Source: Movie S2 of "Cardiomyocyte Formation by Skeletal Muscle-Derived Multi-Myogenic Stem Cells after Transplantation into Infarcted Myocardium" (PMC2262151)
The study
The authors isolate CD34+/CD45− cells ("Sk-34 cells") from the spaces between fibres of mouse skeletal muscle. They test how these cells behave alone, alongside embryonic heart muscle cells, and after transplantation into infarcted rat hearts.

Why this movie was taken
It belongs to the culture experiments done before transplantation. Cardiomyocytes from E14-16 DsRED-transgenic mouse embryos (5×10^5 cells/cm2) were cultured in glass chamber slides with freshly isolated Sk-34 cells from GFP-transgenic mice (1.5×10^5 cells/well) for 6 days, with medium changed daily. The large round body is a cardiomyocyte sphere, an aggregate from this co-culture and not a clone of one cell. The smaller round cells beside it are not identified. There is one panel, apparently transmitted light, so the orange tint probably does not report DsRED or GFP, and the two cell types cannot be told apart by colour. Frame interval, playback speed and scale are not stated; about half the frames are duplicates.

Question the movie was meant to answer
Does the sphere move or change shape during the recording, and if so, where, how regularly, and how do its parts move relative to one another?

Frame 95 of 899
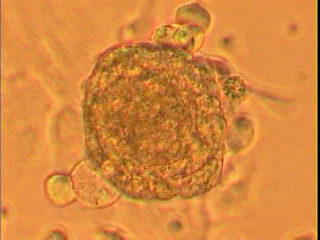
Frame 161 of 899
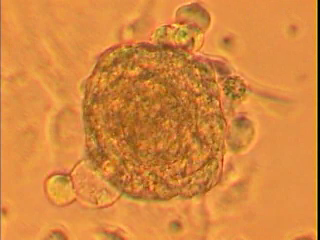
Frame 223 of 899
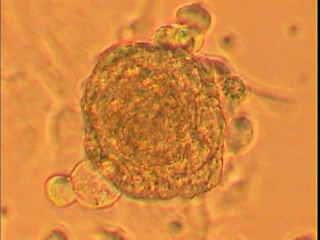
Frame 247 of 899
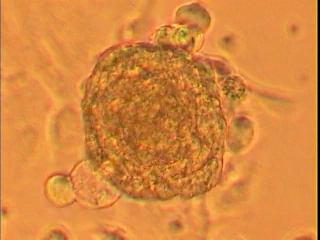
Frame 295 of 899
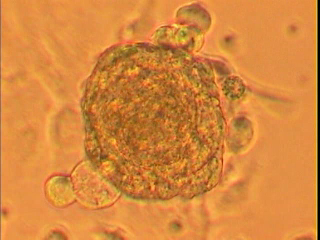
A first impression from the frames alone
Two-beat rule: no short interval follows another until the final run, so the skipping seems to have memory. Seen: nine close pairs (75/93, 141/159, 227/243, 299/317, 365/385, 469/487, 537/553, 707/723, 809/823) are each followed by a pause, and no third beat comes at the short spacing. Inference: of the 22 intervals up to 823, 9 are short; if the order were random, the chance of no two being adjacent is about 0.4%, though this test was chosen after the fact. Independent random capture failure is therefore a poor explanation. One alternative the notes did not consider is that the second beat is a coupled extra beat set off by the first, by an afterdepolarisation or a re-entrant echo, which would explain the near-fixed spacing. Others are fatigue of conduction after two impulses, or a pacemaker suppressed by firing twice. The single beats at 419, 621, 657 and 775 show that the partner is not obligatory.

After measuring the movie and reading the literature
Heart-cell ball beats in ones and twos
In one recording, a small ball of cultured heart cells beat once or twice and then paused, never three times in quick succession until the last second or so of frames, and most pauses lasted close to a whole number of one short interval.

Nothing in this movie tests mechanism: there is one sphere, no electrical record and no intervention. What it shows is timing.

The sphere contracts as one body. Motion traces give 27 clean beats, with 9 of 9 listed pairs and 4 of 4 listed singles. Among the first 22 intervals nine are short and none adjoin. The reader's 0.4% is right for shuffled intervals, a version correcting for the chosen cut gives 0.2%, and lag-1 correlation is -0.60. The order therefore seems to have memory. The evidence is weaker against a clock captured at random: 0.024 to beat 823 and 0.086 for the whole movie.

Intervals also cluster near multiples of 16.9 frames: 11 of 13 long ones lie within two frames, and a unit fitted in either half predicts the other. This survives when only group starts are timed. A second beat triggered by the first would explain its own delay, but not that. The simpler reading is that it is the next tick of a regular source and pauses are failed ticks. Two captures were followed by failure in 9 of 9 cases, a lone capture by another in 9 of 13; including the closing run, 2 of 11 pairs break the rule.

Several measurements go against this reading. Nothing moves at missed ticks. A unit taken from the short intervals alone, 17.5 frames, fits only 6 of 13 long intervals within two frames. Residuals do not show that a clock keeps phase, and the closing beats leave the grid. Among eight pairs, closer coupling preceded a longer pause, as an extra beat or overdrive might give; but this depends on the onset threshold and disappears with the ninth pair. Pauses after pairs and singles do not differ in length, so two-beat suppression as sole cause is not supported. First and second beats look alike, but sampling is too coarse to compare origins.

The only other movie shows loose Sk-34 cells and cannot test repetition. The paper reports spontaneous synchronous contraction, and the passages and figures examined give no timing. The nearest opened paper sought propagation block in irregular mouse co-cultures and found none; interval multiples with grouped beating are known from clinical exit block. This is one new, untested case of a known kind, and it does not show that Sk-34 cells cause it.

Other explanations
1. Second beat is a coupled extra beat (afterdepolarisation or re-entrant echo); about 20%. For: near-fixed coupling, optional partner, and a post hoc trend in which closer coupling precedes a longer pause (Spearman -0.95, n=8). That trend weakens with onset threshold (-0.74 to -0.98; -0.61 to -0.96 without the 20.2-frame pair) and is lost when the ninth pair is included (-0.37, P=0.34). Against: it does not explain why first-to-first intervals are multiples of the coupling interval, unless the pacemaker has the same period. The same contraction shape and onset map do not decide it.

2. Graded suppression or fatigue by two beats as sole cause; about 7%. It predicts longer pauses after pairs than singles; they do not differ (n=8 against n=5, P=0.83). The trend above is for it, with the same weaknesses.

3. Memoryless capture of clock ticks; about 10%. P=0.007 by tick shuffle, but only 0.024 and 0.086 by simulation. The reader's rejection is stronger than the data.

4. Burst oscillator without a silent clock; about 10%. Many group starts are 66-72 or about 85 frames apart, but 34, 35, 50, 51 and 54 also occur.

5. Duplicated, spliced or looped frames; under 2%.

A contribution of Sk-34 cells cannot be told from this movie.

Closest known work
Nearest: PMC4736407 (opened). Mouse ES-cell cardiomyocytes beat highly irregularly with adult cardiac fibroblasts (interval CV 40.5%) but not with mesenchymal stem cells; Poincare plots were used to look for propagation block and none was found. Same: irregular mouse co-culture and the same question. Differs: near-multiple intervals with order dependence are seen here. What is left as new is that one descriptive case.
PMC4722014 (opened): clinical exit block with long interval twice the short, plus Wenckebach grouping. Same principle; patient ECG.
PMC8178324 (opened): video of embryonic mouse cardiomyocyte clusters; interval variability can exceed that of single cells. No sequence analysis in the passages read.
PMC12900431 (opened): phase resetting in human spheroids and modulated parasystole; imposed stimuli.
PMC13174630 (opened): noise-assisted firing of sinoatrial cells; mechanistic lead only.
PMC5644204 (opened): progenitor-myocyte co-culture favours tachyarrhythmia; monolayer, no paired beats in the passages read.
Bursting and Wenckebach cycles in chick heart aggregates are recalled, not verified here.

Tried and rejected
Local twitches at missed ticks: a first test gave a small excess (0.028), but its window included relaxation tails and pre-beat frames; with these excluded it vanished. In the looser test an injected 2% beat gave 0.030 and a 10% beat 0.19, so electrical events or very small twitches remain possible.
Different origin of first and second beats: 0 of 88 blocks above |z|=3; time resolution inadequate.
Weaker second beats: peak 12.37 against 12.65, paired P=0.13, n=9.
Longer pauses after pairs: not found.
Coupling against next pause: strong at n=8, threshold-dependent, lost at n=9, found after the fact. Pause before a pair against coupling: none.
Phase-keeping against accumulating jitter: undecided.
Looping: none found.
PMC13037587 was opened by mistake and is irrelevant.

